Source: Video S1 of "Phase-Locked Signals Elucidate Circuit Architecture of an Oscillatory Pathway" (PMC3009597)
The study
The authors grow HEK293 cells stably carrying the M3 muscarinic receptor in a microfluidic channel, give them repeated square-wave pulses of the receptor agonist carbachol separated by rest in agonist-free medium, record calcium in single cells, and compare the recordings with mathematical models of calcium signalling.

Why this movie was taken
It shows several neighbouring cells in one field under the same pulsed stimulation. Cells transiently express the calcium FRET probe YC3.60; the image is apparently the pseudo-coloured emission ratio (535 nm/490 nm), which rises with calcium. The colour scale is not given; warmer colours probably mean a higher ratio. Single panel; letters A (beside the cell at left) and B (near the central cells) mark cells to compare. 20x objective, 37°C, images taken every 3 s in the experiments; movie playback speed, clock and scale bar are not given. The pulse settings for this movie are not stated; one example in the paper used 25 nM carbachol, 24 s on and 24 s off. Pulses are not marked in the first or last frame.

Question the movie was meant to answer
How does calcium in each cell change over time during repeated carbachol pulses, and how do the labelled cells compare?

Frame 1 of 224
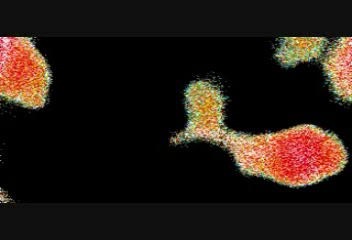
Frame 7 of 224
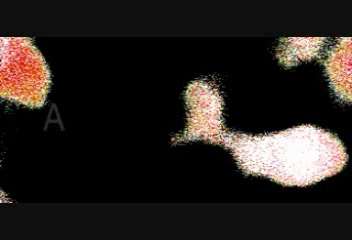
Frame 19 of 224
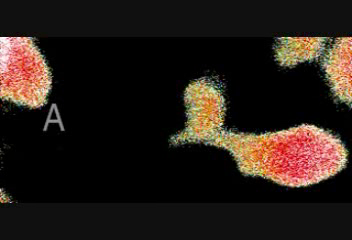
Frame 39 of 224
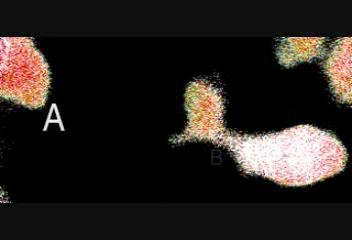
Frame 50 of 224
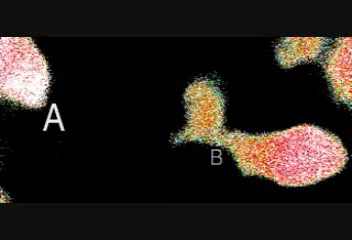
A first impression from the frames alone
Cell A alternates between late, brief and prompt, long calcium releases while its neighbours answer every pulse fully. Seen: A's second, fourth and sixth responses start within about one recorded image of B and stay near saturation (frames 45, 110-116, 177-184). Its first, third, fifth and seventh start two to three images after B and are brief, with the fifth almost absent (frames 146-153). B and the two small cells fire strongly each time. Established: IP3 receptor inhibition by calcium, store refilling and receptor desensitisation all recover over time, and slow recovery under pacing can produce beat-to-beat alternation. Inference: A is paced near a period-doubling limit. Each long release clears late, shortens the next rest and so causes a late, brief release. This is neither clean one-to-one following nor clean skipping of every second pulse, so a spike count with a threshold could class the cell either way. Lag, duration and height together show the intermediate state. Basis: pattern seen, mechanism inferred.

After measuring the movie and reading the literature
One cell fully answers every second drug pulse
Under regular drug pulses, one cell of the four compared (A) gives a large, prompt calcium release at 3 of 3 even pulses and a smaller, later one at 4 of 4 odd pulses, which is the beat skipping with leftover small spikes that the paper already reports, although the movie's clipped colours exaggerate the timing difference by an unknown amount.

The decisive tests of cause (unclipped ratios, pulse marks, changed rest or dose) cannot be run on this movie, and no second movie exists.

What is seen is firm. Without repeated frames there are 78 images and seven responses. In cell A, 3 of 3 even responses are larger, earlier and longer than 4 of 4 odd ones; areas run 2.09, 4.35, 1.44, 4.33, 0.71, 4.64, 1.71. Of the four named cells only A alternates: even-to-odd ratio 2.99, against 0.93-1.00 in B, the small upright and the top cell. The pattern holds in six parts of A. Three faint edge fragments add little: the one touching A does not alternate, but the lower-left one is borderline in area (p=0.057), though not in peak.

The biology is the paper's own. The legend names A as a cell with ratio 0.5 beside one-to-one neighbours. Figure 1B-C plots such an alternating cell, the supplement others, and Methods define the small spikes as sub-threshold, 10-33% of maximum. Carbachol pulses also entrain some islets 2:1.

Timing is what the reader adds. Odd responses are later in 4 of 4 cases, even at 8% of the display range. But strong plateaus in A are clipped, mostly 77-86% near-white pixels, and a tall spike clipped near its foot looks early and long. In a simple model this yields a false delay of 0.6-1.3 images. Measured delays are 0.78-2.78 images, and strong responses last longer than modelled. Clipping therefore explains part, not demonstrably all. In Figure 1B weak peaks, read by eye, are late in only some cycles.

The rest-dependent loop is untested. Rest correlates with area (r=0.90) and lag (r=-0.91) over six intervals, and within each class the signs agree with the reader. Yet alternation at a fixed pulse period creates the pooled correlation, three points per class prove nothing, and the even lags fall steadily with time. In heart cells, slower release recovery after a large transient is documented, so the mechanism is plausible, not shown. Weak responses end within about 0.7 image of B's neck, while strong ones outlast it by 1.2-1.7, perhaps a washout effect; this too could come from clipping.

Verdict: observation real in one cell; alternation in height already reported and plotted; lag and duration not analysed in the paper, and only partly trustworthy here.

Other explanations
1. True alternation of release timing and duration, long release shortening the next rest (the reader's reading). For: onset difference in 4 of 4 odd responses even at 8%; across six intervals rest correlates with area r=0.90 and lag r=-0.91; within even responses (n=3) r=0.84 and -1.0, within odd (n=3) 0.54 and -0.50, all in the predicted direction. Against: the pooled correlation is built in by alternation at fixed pulse period; n=3 per class is not evidence on its own; among odd responses the smallest (0.71) does not follow the shortest rest (5.37 versus 5.28); even lags also just fall steadily with time; and in Fig 1B weak peaks are later than large neighbours in only some cycles, by eye. As an addition to rival-free 2:1 locking, about 20%; period doubling itself untested.
2. Pulses alternating at A's position. Against: 0 of 3 other named cells and not the upper-left fragment touching A alternate; the authors use this movie to exclude delivery failure. For: the lower-left fragment, on A's side, is borderline in area (p=0.057), though not in peak. About 4%.
3. Overlap, focus, bleaching or repeated frames. Against: same pattern in six sub-regions of A and in an inner region (ratio 3.04), repeats removed. About 2%.

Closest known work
PMC3009597 (source; opened): same movie, cell, 2:1 alternation, sub-threshold spikes and recovery idea; height and counts only, no lag or duration.
PMC6364940 (passages opened): pulsed carbachol on mouse islets gives 2:1 entrainment, one calcium pulse per two stimuli, in 4 of 12 islets at 2 min rest. Same agonist and locking ratio; differs in being whole islets with their own rhythm, and in the passages seen no lag or duration of alternate responses.
PMC9067505 (passages opened): rabbit atrial cells show calcium alternans with prolonged release refractoriness; it cites earlier work in which release recovery is slower after a large transient than after a small one. Same logic as the reader's loop; differs in electrically paced cells and ryanodine receptors.
What is left as new: only the lag and duration pattern in one cell, seen through clipped colour. Eight searches found no closer open paper.

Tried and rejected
Alternation in B, small upright and top cell: none. Edge fragments: none in upper-left; lower-left borderline in area (p=0.057), not in peak; upper-right ratio 0.73, p=0.20, uninformative. Sub-regions and inner part of A: unchanged. Thresholds 8-70%: order unchanged where reached. Rest dependence: predicted direction but not separable from alternation or drift. Pure clipping as the whole explanation: falls short on lag and strong duration. Clock: 11.67 images at 3 s is 35 s per pulse, matching no pulse+rest pair found (24+24, 24+8, 24+64, 16+24, 32+24 s), so images were probably dropped on export; lags are given in images.

